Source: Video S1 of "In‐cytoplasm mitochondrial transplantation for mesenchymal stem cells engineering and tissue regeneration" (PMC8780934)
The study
The authors isolate mitochondria from adipose-derived mesenchymal stem cells (ADSCs) of a 40-year-old human donor, add them to cultured ADSCs from a 74-year-old donor, and test what this does to the recipient cells.

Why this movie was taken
It is the control of a dose series (none, low, medium, high), with no donor mitochondria added. Live recipient ADSCs were filmed in a 96-well plate on a high-content imager (20x objective, 37°C, 5% CO2). Green: MitoTracker Green FM, the cells' own mitochondria. Blue: Hoechst 33342, nuclei. Red: the channel for MitoTracker Red CMXRos, which labels donor mitochondria in the other movies; none were added here. The methods give one image every 15 min for 12 h; no clock or scale bar is visible in the frames supplied. The file opens with a title card ("Control (absence of exogenous mitochondria)"); a late frame is one square panel labelled "Merged chanel (Red + Green)", with blue also visible. Channels may be shown one after another, so the sequence may restart; this is unsure.

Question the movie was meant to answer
Without added mitochondria, what do the signal in each channel and the cells themselves look like over time?

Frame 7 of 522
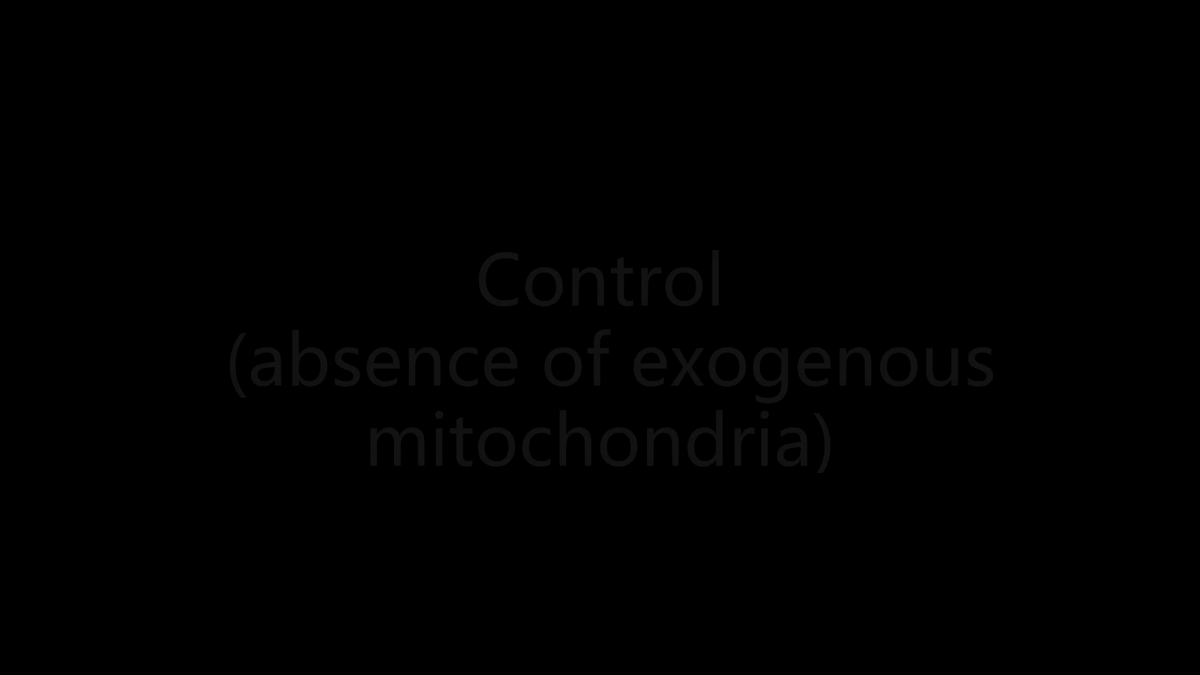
The system is a culture of adipose-derived mesenchymal stem cells from a 74-year-old donor, left with only their own mitochondria. These are flat, adherent, migratory cells. Their mitochondria make ATP and form a network that motors carry along microtubules and that fusion, fission and mitophagy keep remodelling. In other work, mesenchymal cells from older donors often show weaker respiration and more oxidative damage, which is the reason for trying to supply them with mitochondria from a younger donor.

MitoTracker Green accumulates in the cells' own mitochondria and reports where they lie, with only a limited dependence on membrane potential. Hoechst binds DNA and marks each nucleus. CMXRos labels donor mitochondria in the companion movies, so here its channel should hold only background, such as bleed-through or autofluorescence from lipofuscin, which tends to build up in aged cells. The control therefore sets the baseline for false donor signal and for how the cells move, divide or suffer under repeated imaging. With no CMXRos present, it cannot test whether dye leaks from donor mitochondria into recipient cells.

The cells' present state is unknown: the frame holds only the title card naming the condition, so its darkness says nothing about mitochondrial signal or cell health.

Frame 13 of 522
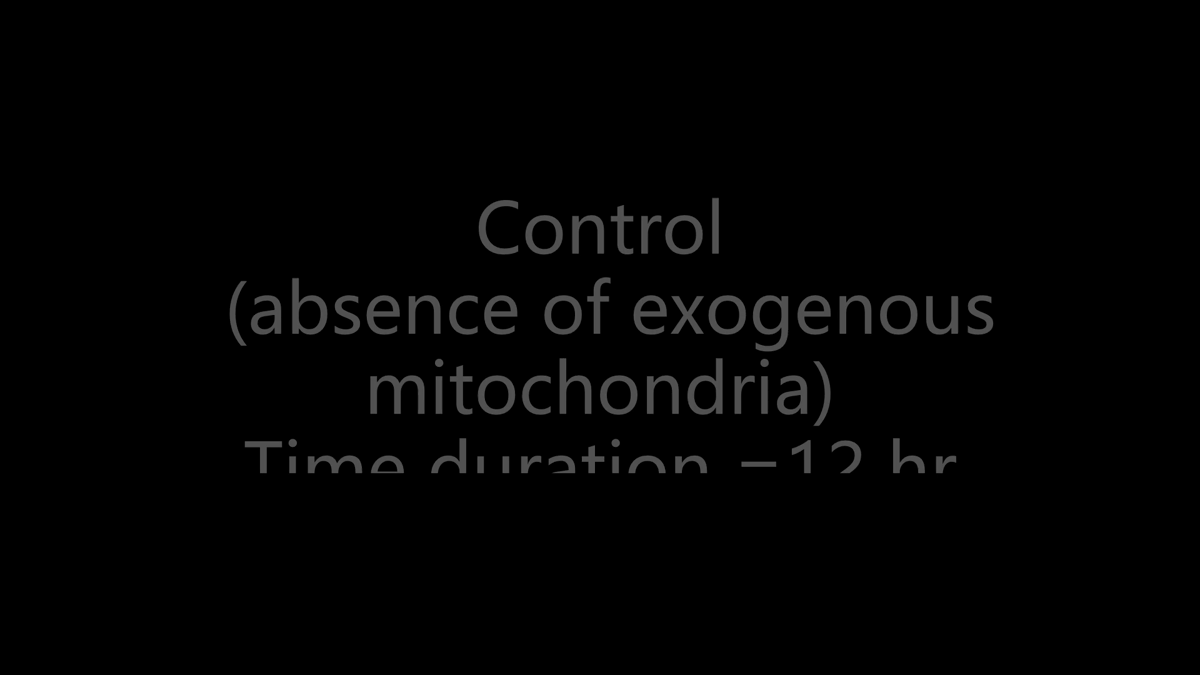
The cells are still not shown, so nothing can yet be said about their mitochondria, nuclei or behaviour. The card now adds a duration of 12 h, matching the methods, and this sets which processes the control can reveal.

At one image every 15 min, cell crawling, shape change and perinuclear clustering or spreading of the mitochondrial network should be traceable. Mitosis in cultured human cells usually takes about an hour, so a division would span only a few images. ADSCs from older donors often take days to double, so few divisions are expected here, and their scarcity alone would not indicate damage. Single fission and fusion events take seconds to minutes and would fall between images. A slow loss of MitoTracker Green signal over 12 h could reflect bleaching, dye loss or mitochondrial turnover, which this stain alone cannot separate.

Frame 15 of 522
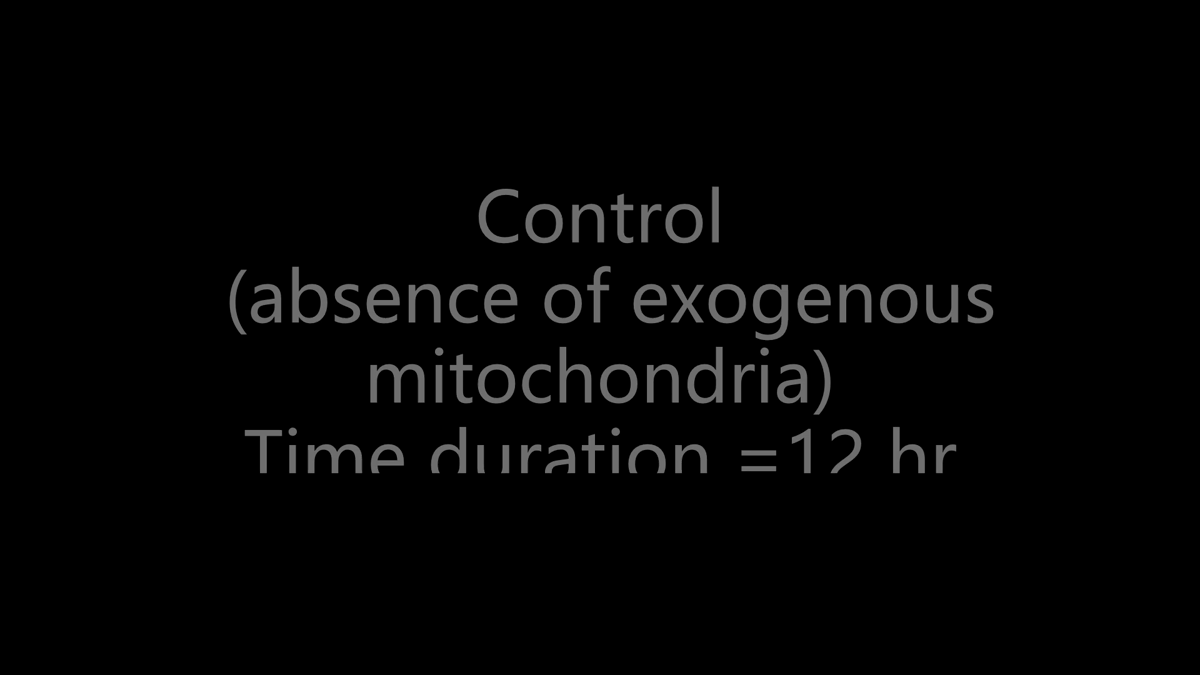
The cells remain out of view, so this interval adds no evidence about their mitochondria, nuclei or movement. Only the title card brightens, which reports nothing about MitoTracker Green, Hoechst or the CMXRos channel, and no culture time can be read from it. The baseline of the aged ADSCs therefore stays open until the first cell images appear. Those will need to show whether the cells begin spread and attached, with mitochondria extending through the cytoplasm, or already rounded and stressed, because any later change over the 12 h has to be judged against that starting state.

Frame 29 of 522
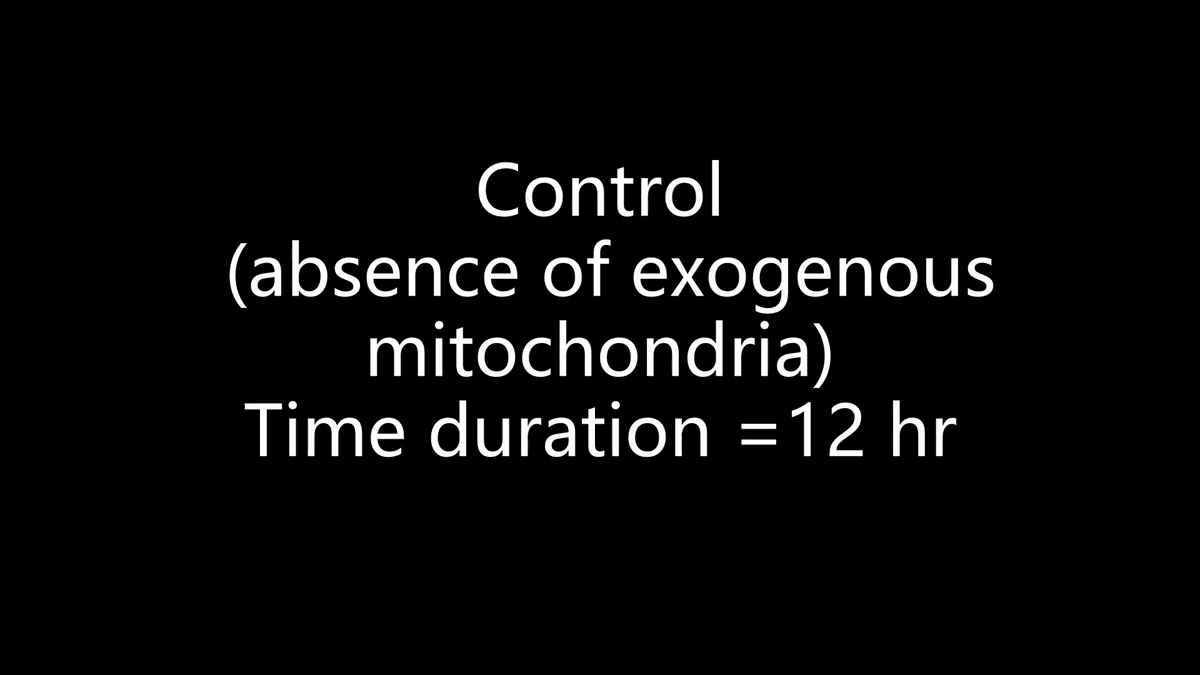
The aged ADSCs are still hidden behind the title card, which has only finished fading in. The interval therefore shows nothing of their mitochondria, nuclei or movement, and no culture time can be assigned to it.

The completed card confirms the condition: no exogenous mitochondria, followed for 12 h. Any mitochondrial signal that appears later must therefore come from organelles the cells already had or made themselves. Mammalian cells build mitochondria by growing and dividing existing ones, usually over days, so a large rise in MitoTracker Green within 12 h would more probably reflect dye redistribution, cell rounding that stacks mitochondria in depth, or focus drift than new mitochondrial mass. Likewise, puncta in the CMXRos channel would point to autofluorescence or bleed-through, not uptake. These are expectations to test once cells appear.

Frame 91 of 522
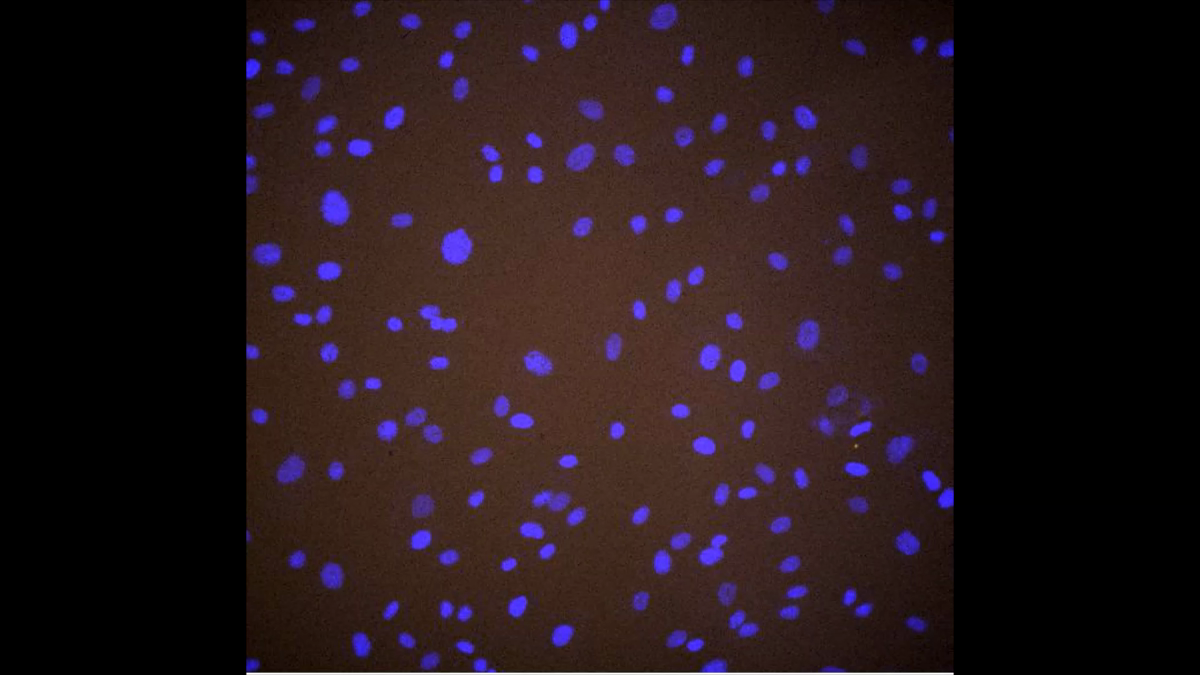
The aged ADSCs come into view as a well-populated adherent layer, with well over a hundred Hoechst-stained nuclei. Most are smooth, separate ovals, as expected of spread interphase cells, and I see no clear mitotic figures, which fits slow cycling but is only one moment.

Nuclear size and brightness vary widely: a few nuclei are roughly twice as long as their neighbours. Large nuclei are common in senescent or polyploid mesenchymal cells, so some of these cells have probably stopped dividing, though Hoechst alone cannot prove it. One small group of dim nuclei sits in a faint Hoechst haze, possibly a damaged or multinucleated cell, or debris.

No mitochondrial network is visible, so this is probably the CMXRos channel shown with Hoechst, not evidence of lost mitochondria. Its diffuse background follows no cell outlines, as expected without donor organelles. A single bright speck beside the hazy group could be autofluorescence or debris; it cannot be a donor mitochondrion.

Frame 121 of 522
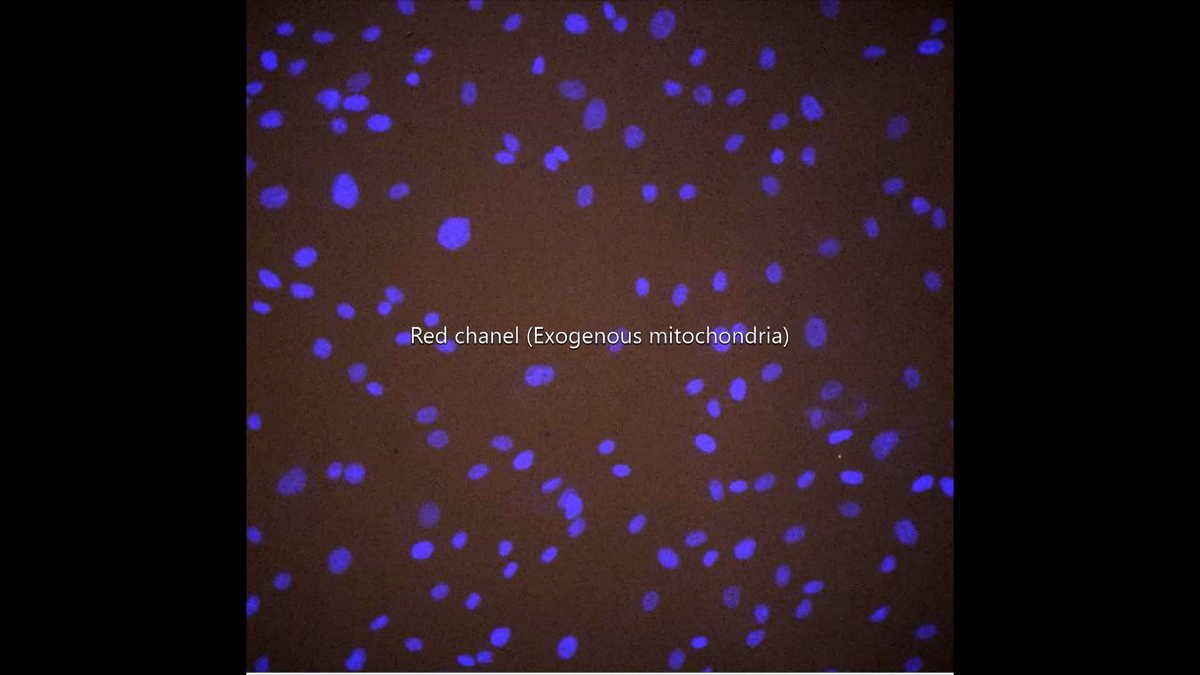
The aged ADSCs are alive and crawling. Their nuclei move in different directions and change neighbours, which stage drift cannot explain. Many shift by about one nuclear length, a few by two. A trio of touching nuclei separates, while two nuclei in a nearby pair come into contact and several others gather into a loose cluster. In adherent cells the nucleus follows the body, pulled and pushed by actomyosin and microtubule motors, so this implies working adhesions and an ATP supply, though not how much of it mitochondria provide.

The very large nuclei keep their form, and I see no convincing division or nuclear fragmentation. Contact between nuclei probably means overlapping cells, not fusion.

The caption confirms the donor-mitochondria channel. Its background stays diffuse, with no new puncta, but brightens by about a tenth. With no donor organelles present, that rise cannot be uptake; fluorescence of the medium or cells, or display scaling, could cause it. The lone speck shifts with the nucleus just above it at a nearly fixed offset, so it is probably carried by that cell, perhaps as autofluorescent material or adherent debris, and less likely loose debris.

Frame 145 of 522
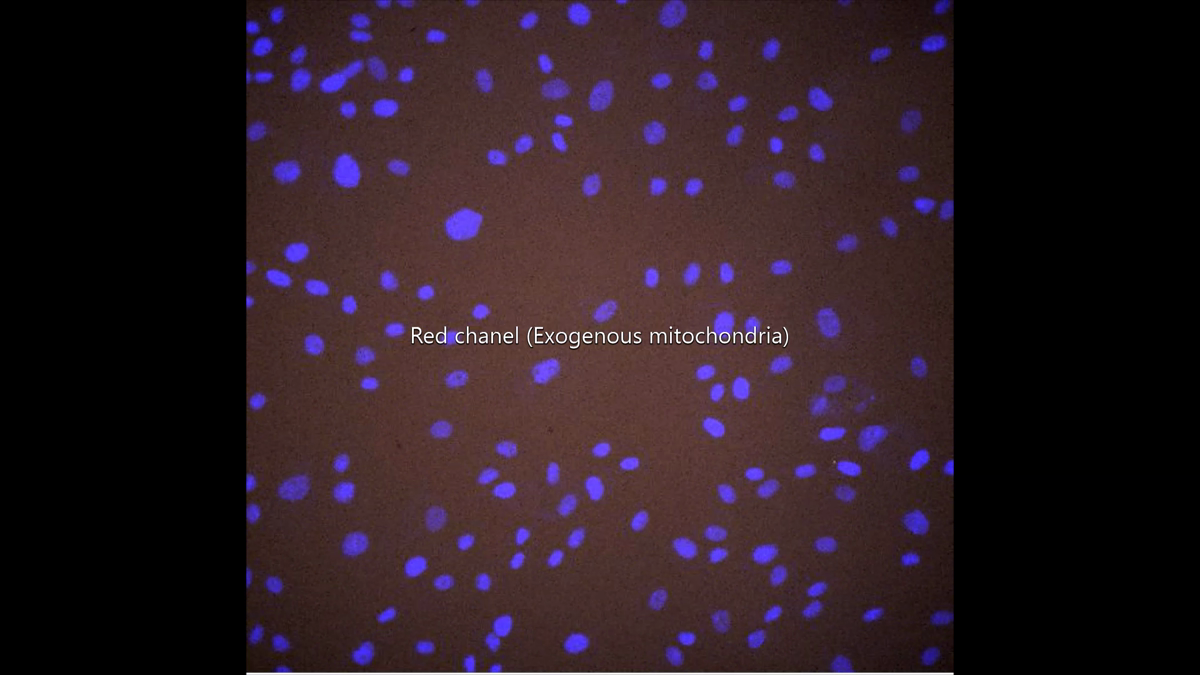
The aged ADSCs keep crawling past and over one another without losing nuclear integrity. Two pairs of touching nuclei resolve into four separate ovals, and the clump among the lower cells opens into individual nuclei. In the crowded upper group, two nuclei overlap and then slide apart. This supports overlap rather than fusion. Cells probably extend protrusions beneath or across neighbours, pull on integrin adhesions and release their rear, with the nucleus following. Part of the motion is shared across the field and may be stage drift, but the separations require movement of individual cells.

I see no condensed mitotic chromosomes, so these separations are not good evidence of division. The largest nucleus becomes slightly more angular, perhaps under cytoskeletal tension. The hazy nuclear group persists without spreading.

The CMXRos channel still shows no mitochondrial pattern, although its diffuse haze keeps rising slowly. The lone speck dims, drops away from the nucleus above it and closes on the one beneath. It is therefore not locked to the first nucleus: it may sit in cytoplasm shared by overlapping cells, or be debris that a second cell has reached.

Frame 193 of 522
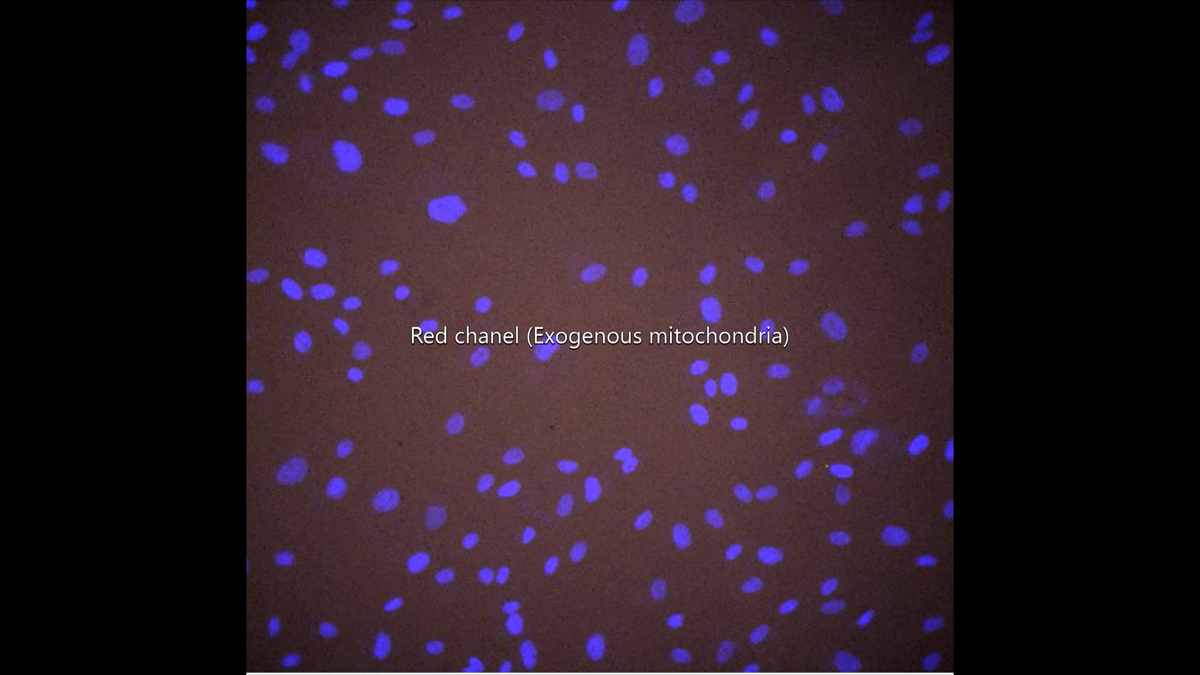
The aged ADSCs keep rearranging as individual cells, and migration alone accounts for the changed spacing of their nuclei. In the lower crowd, two separate nuclei converge until they overlap and another pair comes to lie side by side. Seen only at the end, either pair could pass for daughters of a division, but their approach rules that out. Meanwhile the tight upper group loosens, and one nucleus crosses about two of its own lengths toward the cluster near the hazy nuclei. Contacts form and break without lasting alignment, as expected of mesenchymal cells that crawl individually.

The crawling is slowing. The typical nucleus now moves about 0.11 of its own length between successive images, against 0.18 in the first hours, so protrusion or adhesion turnover is becoming less active, for reasons the movie does not report.

The largest nucleus loses its angular outline and becomes a broader oval while moving little, probably as actomyosin tension around it shifts. Its unbroken shape argues against apoptosis.

No mitochondria-like pattern builds in the donor channel, only a slightly brighter haze. The lone speck now keeps an almost constant offset from the lower of its two neighbouring nuclei, so it is probably attached to or inside that cell.

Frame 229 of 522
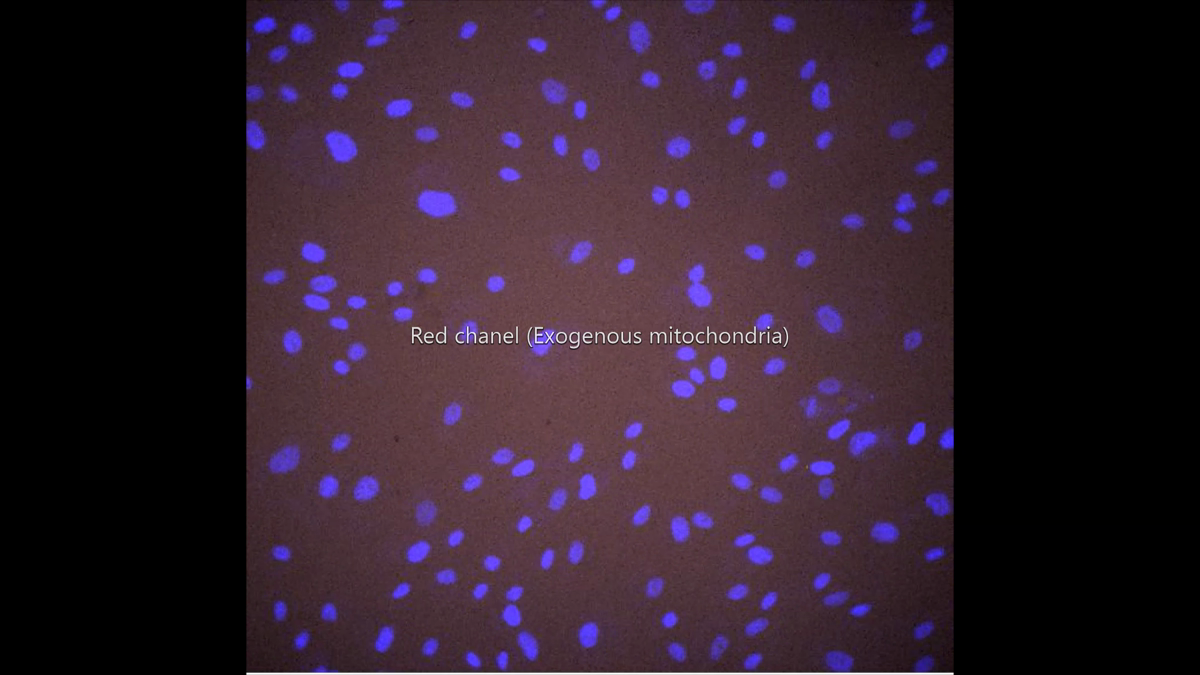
The aged ADSCs keep migrating individually but now at about half their starting pace: the typical nucleus moves under a tenth of its own length between images. Their nuclear contacts again prove temporary. Both pairs that had come together in the lower crowd, the overlapping one and the side-by-side one, separate into intact ovals, as expected when cells cross rather than fuse. Elsewhere new contacts form: two nuclei above the central cluster converge end to end. In the group below the largest nucleus, one nucleus slides beneath its neighbour while another travels about two of its own lengths against the small shift shared by the field. So protrusion, adhesion turnover and rear retraction continue, but less actively; light or dye stress, or settling of the culture, are possible causes.

I see no division and no clear nuclear collapse. The series has shown 24 distinct images; if they span 12 h, each stands for about 30 min, so a one-hour mitosis would appear in only two or so. The hazy Hoechst patch looks more scattered.

The donor channel still gains no mitochondria-like puncta, but its haze is now about a third brighter than at the start and fills cell-free gaps, and the Hoechst haze has roughly doubled. Neither rise follows cell outlines. The lone speck fades while travelling with the lower neighbouring nucleus; because it dimmed and recovered before, focus explains this better than bleaching.

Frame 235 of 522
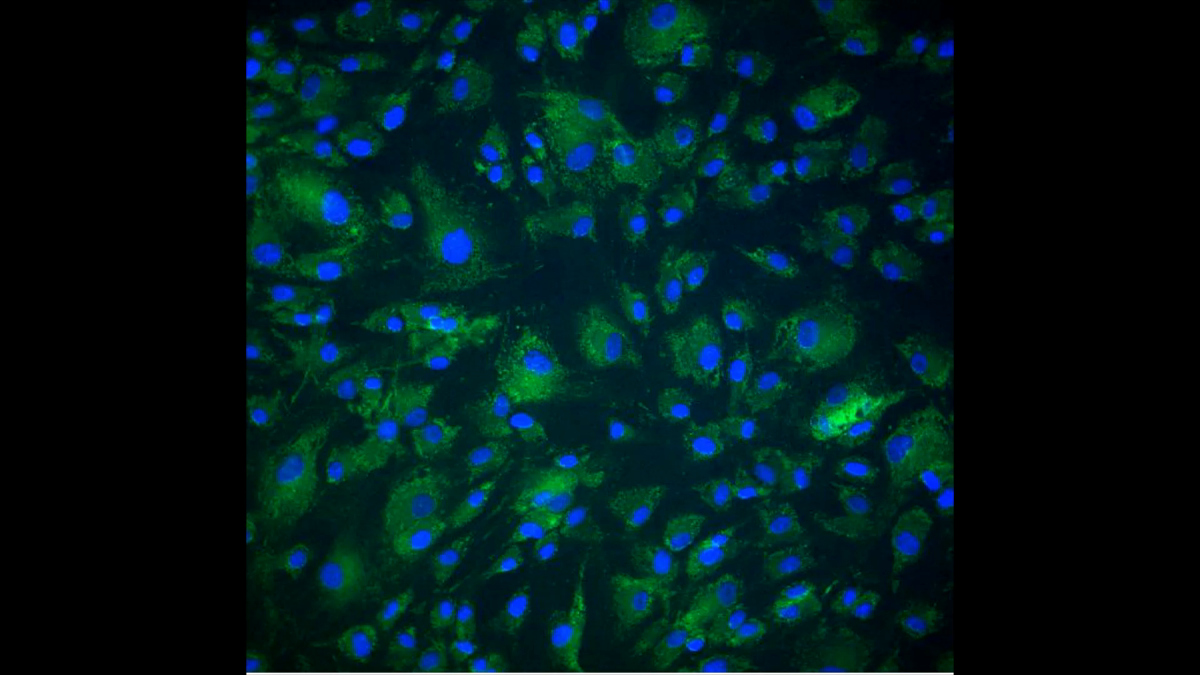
The aged ADSCs do hold abundant mitochondria of their own, because switching to MitoTracker Green reveals stained cytoplasm around most nuclei. The switch is abrupt, so it is not a rise in mitochondrial content. Nuclear positions also jump, and a touching trio like the early one is back, so the time series has probably restarted.

In many cells the signal is dense near the nucleus and thins outward into granules, as expected where microtubules gather organelles around the cell centre. The granularity could mean fragmented mitochondria, but this resolution cannot settle that.

Cell form varies: small or spindle-shaped cells lie among broad, flat ones, and the largest nuclei sit in wide cytoplasm, which fits enlarged, possibly senescent cells. Thin processes and open gaps fit a migratory, non-confluent layer.

The hazy nuclear group coincides with the brightest, compact staining, making loose debris alone less likely; a thick, overlapped or damaged cell, or autofluorescence, could explain it.

